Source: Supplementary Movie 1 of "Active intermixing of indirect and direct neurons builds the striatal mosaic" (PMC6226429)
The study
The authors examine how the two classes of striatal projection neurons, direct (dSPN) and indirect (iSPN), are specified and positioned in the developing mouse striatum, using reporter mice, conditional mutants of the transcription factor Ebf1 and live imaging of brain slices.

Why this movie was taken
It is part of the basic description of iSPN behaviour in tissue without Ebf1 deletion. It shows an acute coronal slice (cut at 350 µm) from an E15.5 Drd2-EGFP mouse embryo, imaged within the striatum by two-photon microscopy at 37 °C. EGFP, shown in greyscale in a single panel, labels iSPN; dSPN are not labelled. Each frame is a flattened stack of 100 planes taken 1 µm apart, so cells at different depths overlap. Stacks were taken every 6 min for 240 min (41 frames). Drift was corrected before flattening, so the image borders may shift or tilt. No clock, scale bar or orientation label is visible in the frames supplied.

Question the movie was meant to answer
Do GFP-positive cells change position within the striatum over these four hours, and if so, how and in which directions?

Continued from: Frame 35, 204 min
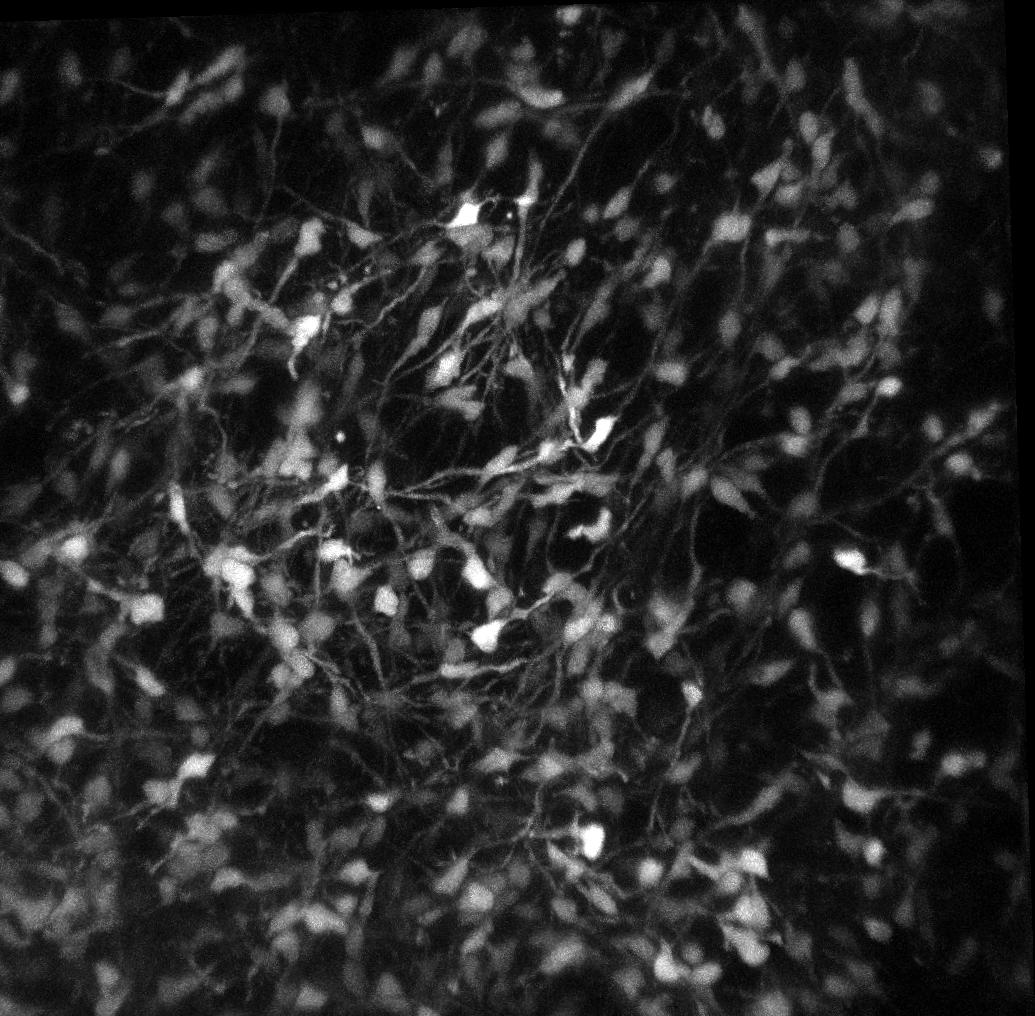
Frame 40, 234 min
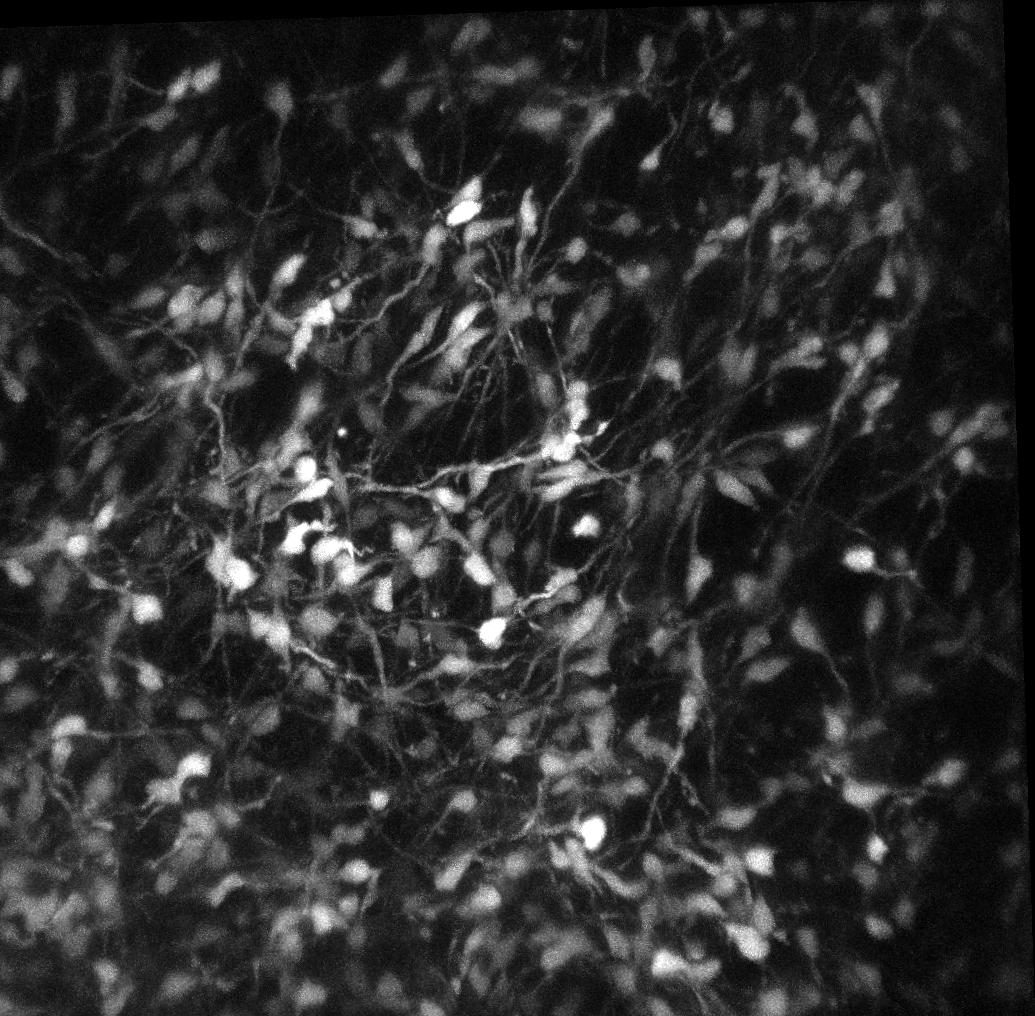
The neuron at the fork has ended its long pause and translocated, while other iSPN still step on their own schedules. Its soma stretched to about twice its length between 216 and 222 minutes, pointing into the long process that crosses the centre of the tissue. By 234 minutes it had gathered into a compact body about one soma length on, leaving a tapered tail. Pulling of the nucleus forward and then rear contraction would fit. A separate swelling filled the steep branch from 222 minutes, so that process more likely belongs to a second cell than to a competing branch.

Above and to one side, another iSPN slid about one soma length along its thin process, mostly between 216 and 228 minutes. On the other side of the fork, a dimmer neuron elongated and moved a little over a soma length along its process between 204 and 216 minutes. Near the paired bright cells, a soma filled a previously thin process between 222 and 234 minutes; it probably jumped in, although overlapping cells could look alike.

The hooked neuron has rounded up, perhaps resting. The bright branched cell remains parked, so migration and pausing still coexist among the iSPN.

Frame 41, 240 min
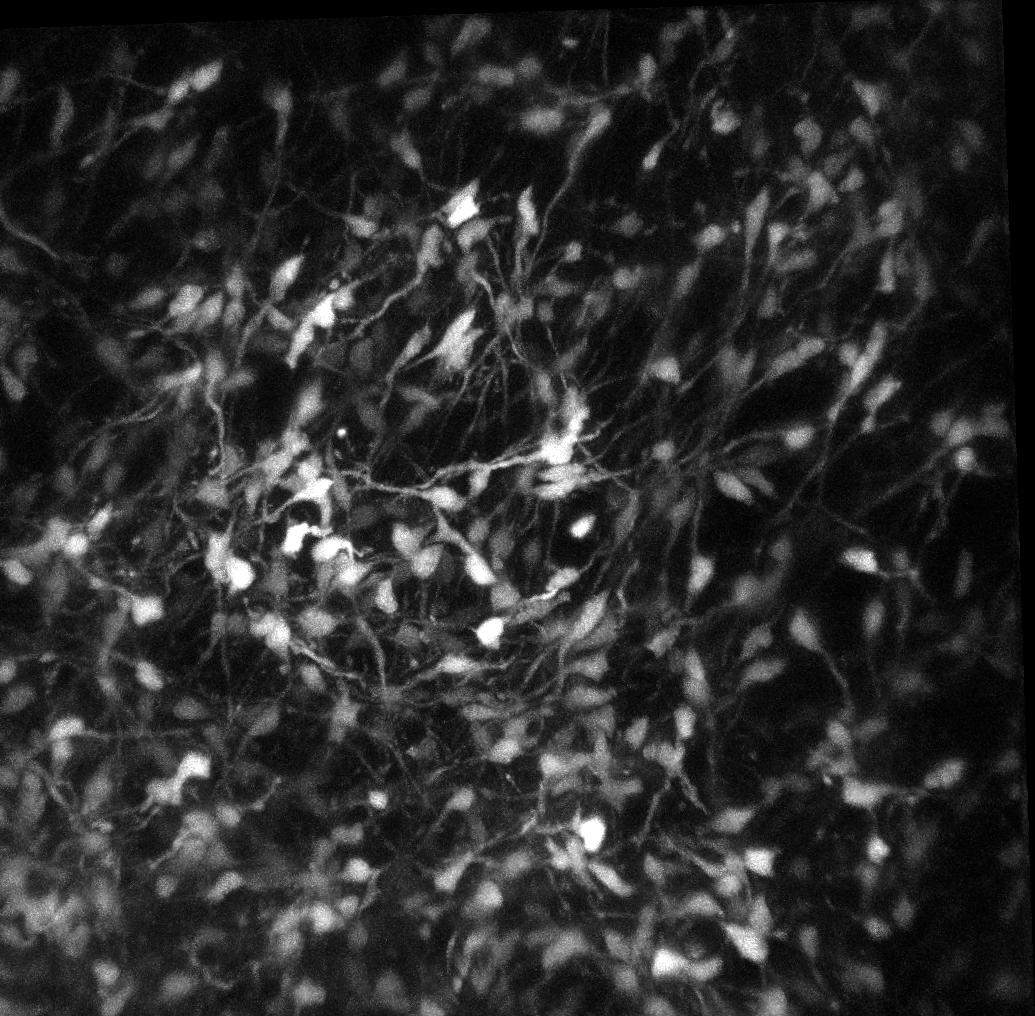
The iSPN are still advancing when the recording ends, and several neurons to one side of the central cluster step almost together. In just six minutes, one soma there stretches into a spindle and slides roughly a soma length along its process. Another, farther toward the edge of the imaged field, becomes a long spindle filling the thick base of its process. These elongated somata lie along roughly parallel processes and shift toward the middle of the field, while neighbouring somata hold position, so whole-slice drift is an unlikely cause. Stretching of this kind probably reflects the nucleus being pulled forward before the rear contracts.

The neuron at the fork stays compact, consistent with a rest after its step. A very bright round cell near the paired cells has vanished; damage, migration or a depth shift could explain this.

Over four hours, then, iSPN do change position, in intermittent steps along their own processes. Neighbours sometimes share a heading, but the movie shows no single tissue-wide direction.

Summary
Young iSPN within the E15.5 striatum migrate individually, alternating long rests with short advances. A neuron extends a process, sometimes branched, and its soma then stretches and moves into it, often leaving a tapered rear. Known from other migrating neurons, microtubule motors move the nucleus forward and actomyosin contracts, notably at the rear (PMC5532600); neither is labelled here.

Within the first 30 minutes some somata were already stepping. The neuron with the long bright process edged forward half a soma length, held still until about 48 minutes, then slid toward its branched tip until about 66 minutes. The same cell rested, then advanced about two soma lengths, mostly between 180 and 192 minutes. A neuron to one side stepped at 30-42 minutes and again at 84-96 minutes on a new heading. Between 90 and 114 minutes two neighbours moved in parallel while another travelled nearly the opposite way. Another reached a process fork at about 132 minutes, paused for over an hour, and moved on between 216 and 234 minutes. Several iSPN were still advancing at 240 minutes, while others stayed parked for much or all of the recording.

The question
Yes: GFP-positive iSPN change position within the striatum over four hours. They move in intermittent bursts of roughly half to two soma lengths, usually along their own processes and often within 6-12 minutes. The field as a whole also shifts and tilts slowly, by up to one or two soma lengths over four hours at its edge, but usually by only a few percent of a soma length per frame, far too slow to explain the bursts. With that shift removed, about 29% of 608 one-hour track segments show a net move of more than a soma length, although linking errors among crowded cells may inflate this. A second control slice gives the same fraction.

Headings include opposite (90-114 minutes), roughly perpendicular (0-60 and 180-204 minutes) and locally parallel (90-144 and 234-240 minutes). The longer moves point into every sector of the compass, so migration is multidirectional. A slight excess along the fork neuron's heading appears in both control slices, but it is weak and its strength depends on which moves are counted. Without orientation labels, paths cannot be assigned to dorsal, ventral, medial or lateral, and flattening hides movement in depth.

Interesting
First, polarity may outlast a pause, but need not. The long-process neuron took two large steps on a similar heading, separated by nearly two hours of rest, whereas the neuron to one side turned by roughly 80 degrees between two steps about 40 minutes apart. I am fairly sure of both, since each bright soma can be followed from frame to frame, but two cells cannot say which is usual. Sparse labelling with a centrosome marker, tracked in 3D, would show whether the centrosome stays in the old leading process or moves before a turn.

Second, motile and parked iSPN lie side by side. Parked cells may have settled, be resting, or be damaged; a four-hour movie cannot distinguish these. The long-process neuron, which looked parked and then moved, shows that some are only resting. Birthdating, a viability dye and longer imaging would help with the others.

Third, from about 150 minutes processes converge on one spot above the centre. A soma leaving a nearby cluster reached that spot by 180 minutes, and elongated somata elsewhere step along parallel processes at 234-240 minutes. Neighbours may share a local cue or use one another's processes or unlabelled axons as a substrate. My confidence is low because overlapping depths could mimic this. The unflattened stacks, dSPN and axon labelling, and cutting individual processes by laser would test it.

